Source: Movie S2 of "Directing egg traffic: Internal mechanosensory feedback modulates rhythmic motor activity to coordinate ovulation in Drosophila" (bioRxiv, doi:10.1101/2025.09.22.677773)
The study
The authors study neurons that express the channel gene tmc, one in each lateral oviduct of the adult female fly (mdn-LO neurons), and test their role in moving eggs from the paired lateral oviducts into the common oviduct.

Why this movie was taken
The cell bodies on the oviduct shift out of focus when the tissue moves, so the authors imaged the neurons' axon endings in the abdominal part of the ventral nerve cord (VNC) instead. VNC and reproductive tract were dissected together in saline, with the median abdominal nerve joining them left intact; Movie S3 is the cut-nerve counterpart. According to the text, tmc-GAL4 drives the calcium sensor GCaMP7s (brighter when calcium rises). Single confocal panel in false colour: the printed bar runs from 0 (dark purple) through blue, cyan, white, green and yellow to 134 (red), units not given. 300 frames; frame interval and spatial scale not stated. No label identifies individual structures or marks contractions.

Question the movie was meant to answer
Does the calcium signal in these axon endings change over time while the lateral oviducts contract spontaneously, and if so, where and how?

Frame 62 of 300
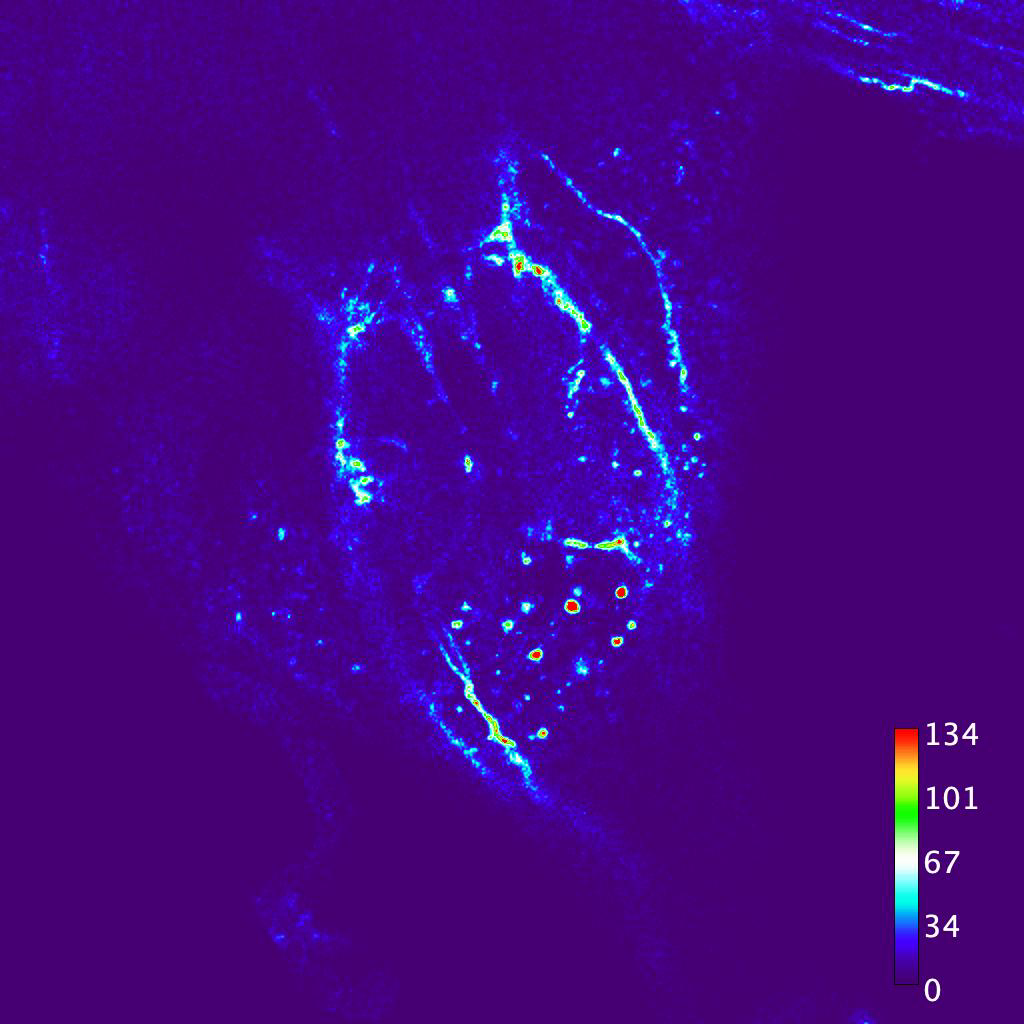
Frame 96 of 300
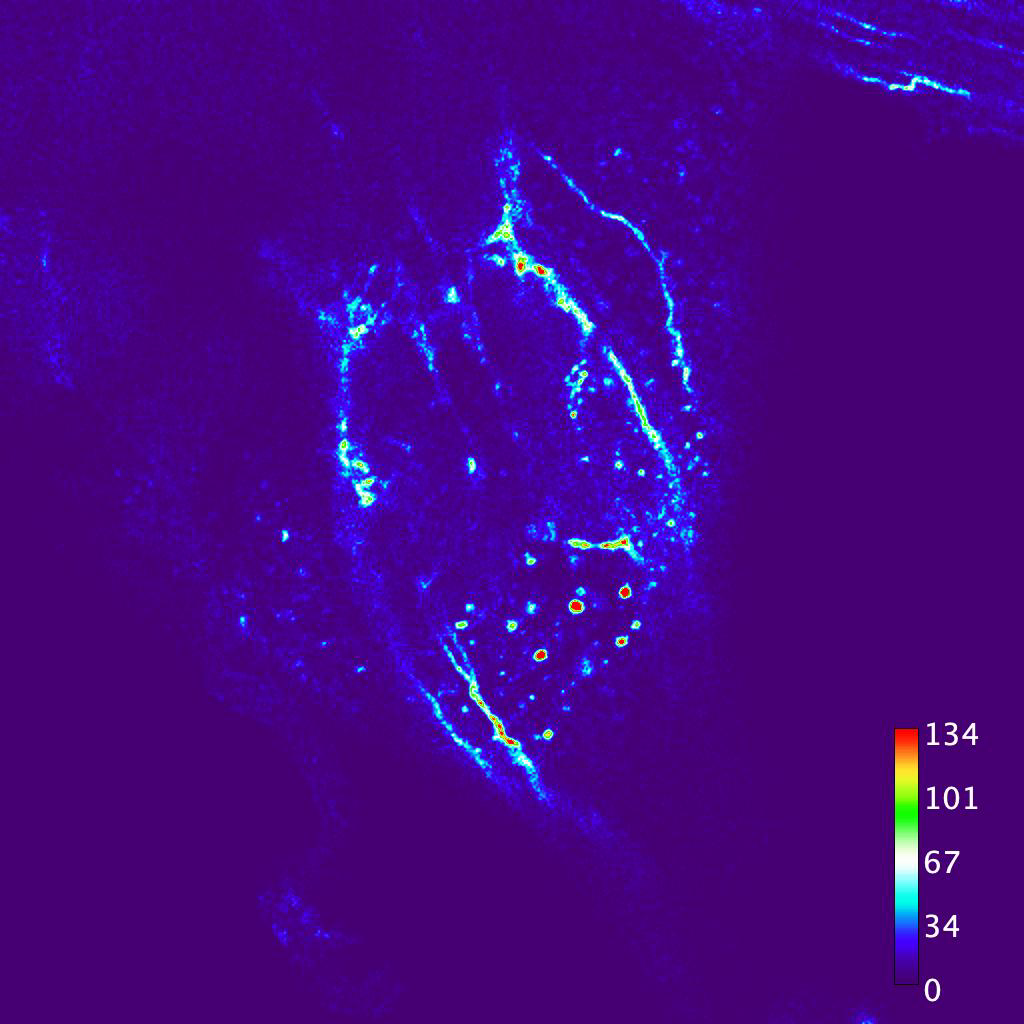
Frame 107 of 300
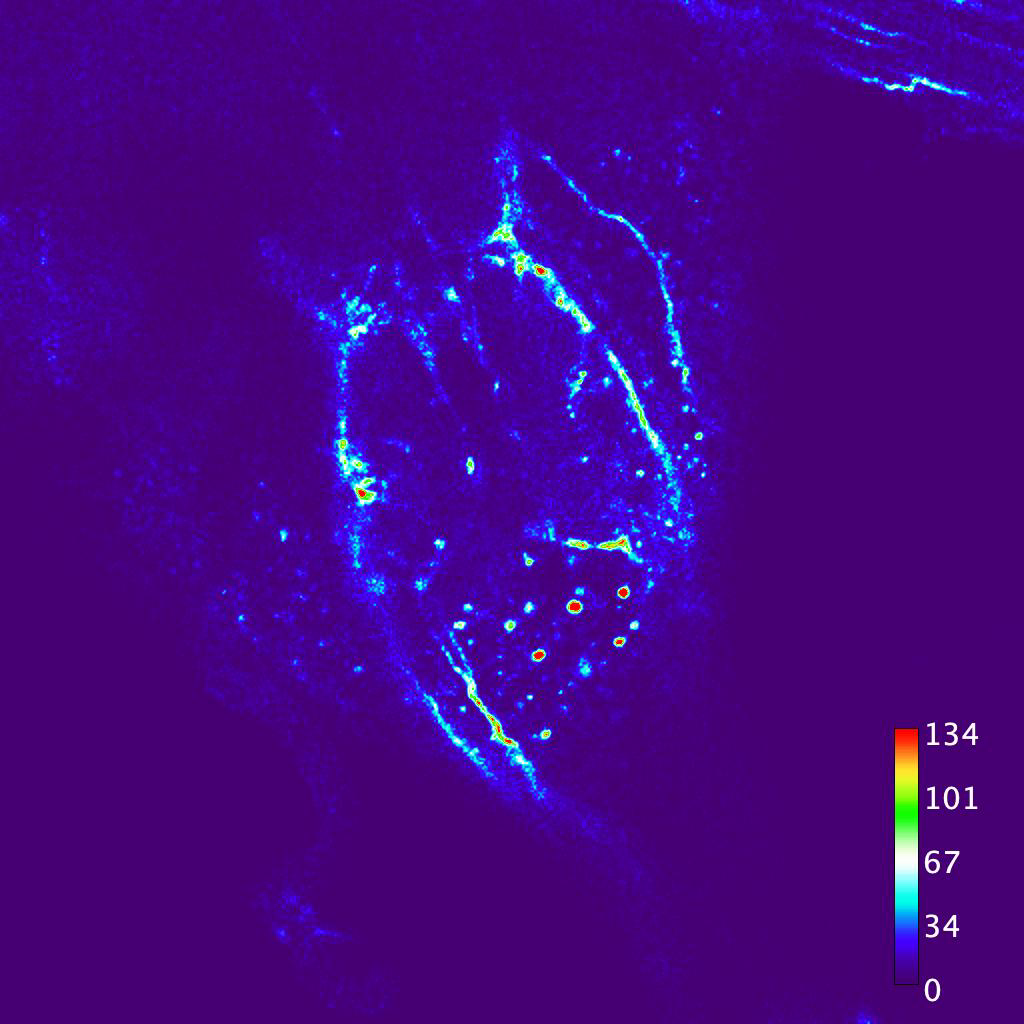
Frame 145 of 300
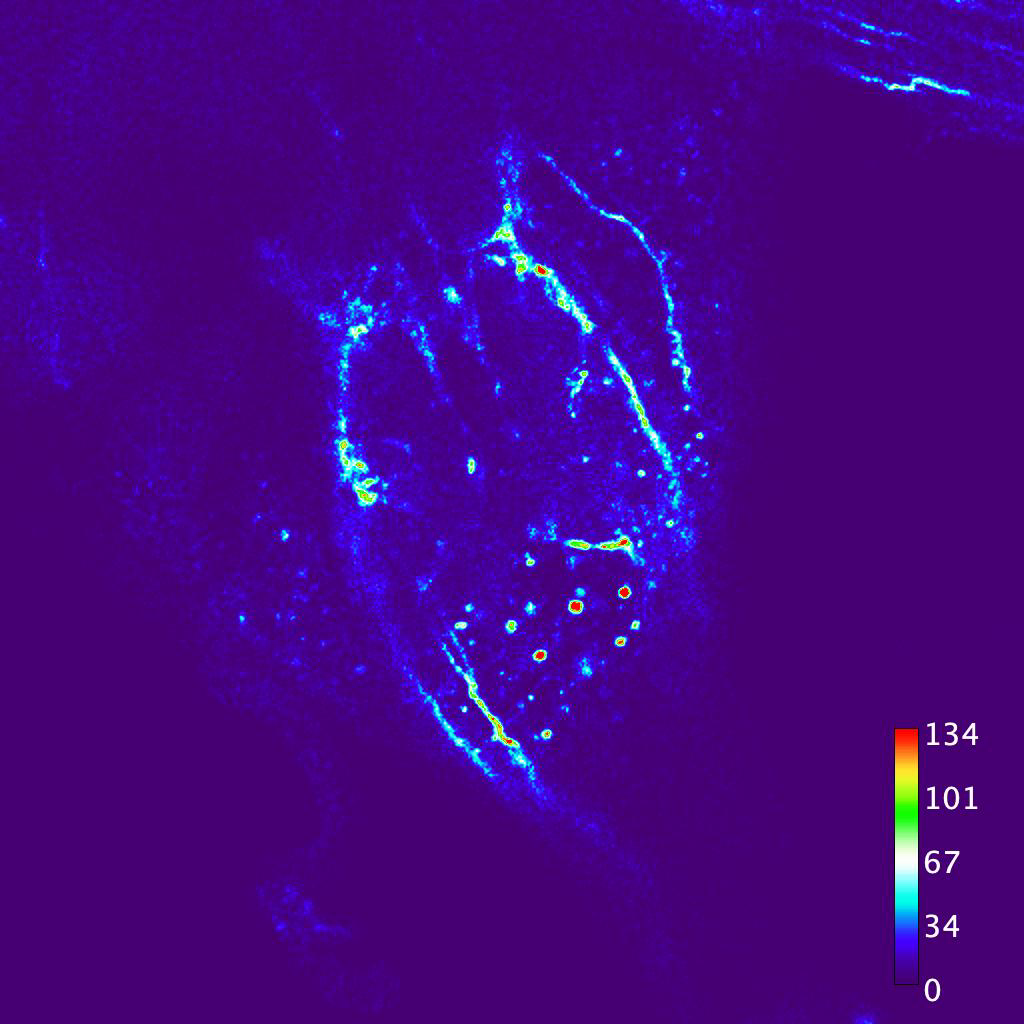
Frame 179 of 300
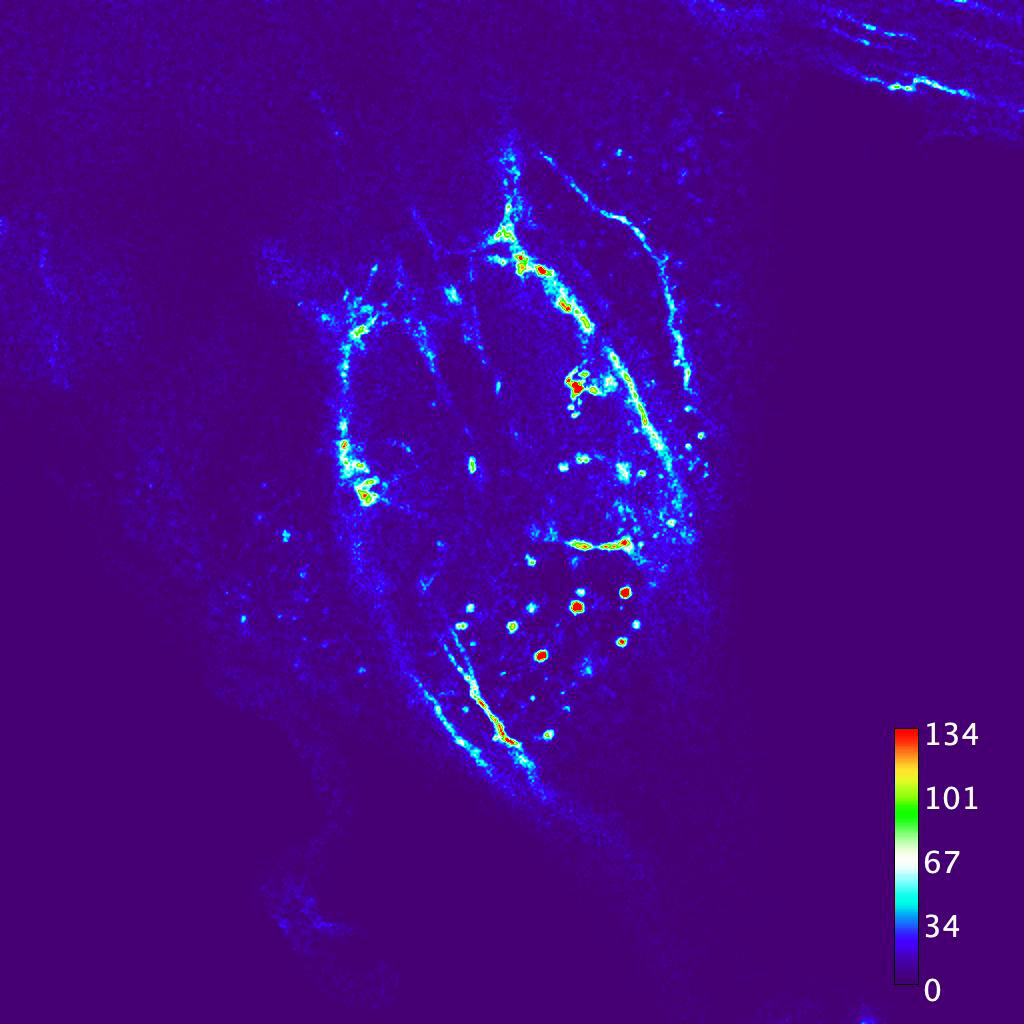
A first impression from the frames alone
The same endings recover fully once, then lock into a raised state. Frames show the bead cluster flaring near 30 and back near rest by 37. After the rises at 177 and 183 it settles at about half again its earlier brightness and stays raised for more than 100 frames, with the upper tract also up. Slow sensor kinetics or slow clearance at these sites should have affected the first event too, unless the larger second load overwhelmed clearance. Inference: a second wave arriving before recovery may switch the terminal into a persistent state, through continued firing, store release or a plateau potential. That would turn a brief duct signal into a lasting central one. A lasting focus change or declining tissue health are alternatives.

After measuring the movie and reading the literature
Nerve endings stay raised, even after nerve cutting
Fine nerve endings in the fly's abdominal nerve cord recovered fully from one calcium burst but stayed raised for over 100 frames after a later one; some endings failed to recover without showing a second wave, and a long raised state also appeared in the one movie where the nerve from the oviduct had been cut.

Not testable here: cause, completeness of the cut, cell identity, and generality, since there is one animal per condition and no static label.

The first reader saw a bead cluster flare and recover near frame 30, then stay raised after 177-183, and proposed that a second wave arriving too soon locks the terminal.

The observation holds. The cluster core runs 28.7, 50.6, 30.5 through the first event, then 30.1, 65.8 and a plateau near 50 that sags slowly to the end. A focus proxy that recovers synthetic shift, blur or gain (R2 0.82-0.94) explains only 18-20% of the plateau pattern, whereas earlier event maps explain 55-78%; the proxy failed on one real jitter epoch.

The pairing idea survives only in part. Of 9 usable blobs drawn from event 1 alone, 3 fell at 183 yet stayed raised at the end, so a visible second wave is not required. But the 3 with a clear step at 183 kept 82-124% of their 177 rise, against 36-49% in those without it. A second wave may therefore enlarge the plateau. The upper tract and lower beads hardly took part in event one and may be other axons. The left axon also rose once and held, though only to its level at the start of the movie.

The cut-nerve movie matters most. Right-side branches step from 25.6 to 42.0, hold near 37 to frame 98, return to rest by 107, partly come back, and rest again by 151; a second episode starts near 234. Of 16 blobs, 8 take part both times, about 4 remain clearly raised at the end, and no registration step accompanies the changes. The rapid fall suggests a drive switching off (inference). Against full equivalence with the intact state, the left side is silent and the tract response is weaker: +4% against +11% and +16% in crude strips.

The paper plots the plateau in Fig. 4C'' without comment and shows small bumps in 4D'' under a legend of 'no activity'. The cut ROI appears to omit the branches; a branch box gives +20%. Fig. 7 draws only duct-to-cord flow. tmc-GAL4 labels many cord processes.

Best account: a genuine lasting calcium state, probably kept up by continuing drive that may not come from the duct. Held contraction in the intact case, octopamine, injury, incomplete cut and other tmc-positive axons remain open. Nearest paper opened: sustained olfactory terminal calcium under continuous odour. Deciding test: replicated cut preparations with branch-level ROIs and a static co-label.

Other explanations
1. Second wave before recovery (first reader): as a requirement, about 10%; as something that adds to the plateau, about 45%. For: the largest residues (3 of 9 blobs) have the step at 183. Against: 3 of 9 lack the step and stay raised; long raised states in S3.
2. Sustained duct input, e.g. a held contraction: about 35% for S2; fails for S3 unless the cut was incomplete. In its favour, the tract response is weaker after the cut (strip +4% peak, +3% hold) than in a crude intact strip (+11%, +16%, plateau +8%).
3. Central or modulatory drive, e.g. octopamine, which excites cut axons in Fig. 4 supplement 1: about 25%; that bath response was bilateral and decayed.
4. Injury discharge or tissue decline: about 20%; S3 is one-sided and returned to rest for about 80 frames.
5. Focus or drift: about 10%. Proxy R2 0.18-0.20 in S2 against 0.82-0.94 for synthetic shifts; 0.07-0.17 in S3.
6. Slow sensor alone: rejected by the first event's 3-frame half-decay.
7. Other tmc-positive axons: tmc-GAL4 labels many cord processes. Unlikely for satellites (event maps 1 and 2 correlate 0.93), possible for the upper tract (183 map correlates -0.17) and quite possible for S3 branches.

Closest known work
Nearest: PMC6581506 (opened, passages): fly olfactory sensory terminals hold calcium through minutes of odour. Same: sustained calcium in sensory axon endings. Differs: stimulus stays on; another sense. Left as new: raised state outlasting its triggering rise in reproductive-tract sensory endings, and one after nerve cutting.
Source preprint 10.1101/2025.09.22.677773 (opened): same traces plotted, not discussed.
PMC3226658 (opened, passages): calcium stores shape olfactory terminal signals; odour-driven.
PMC10713638 (opened, passages): abdominal egg-laying neurons; no terminal plateau in passages read.
Abstract openings only: PMC7685170 (seconds-long presynaptic calcium decay, hippocampus), PMC3396843 (reproductive tract sensory circuit).

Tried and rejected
Repeated frames: none. Saturation as cause: rejected. Drift/focus: low proxy R2; synthetic controls pass, real jitter control weak. Slow sensor alone: rejected. 'Same endings' for every raised site: rejected for upper tract and lower beads. My earlier wording that the pair plays no part: withdrawn, because residue is larger where the second step occurs. 'Second S3 episode still raised' narrowed to about 4 of 16 blobs. Resting 'slow range' in a check overlaps the 177 event in its last window, so not used. Movies S4-S7 not opened; by legend none shows these endings at rest.

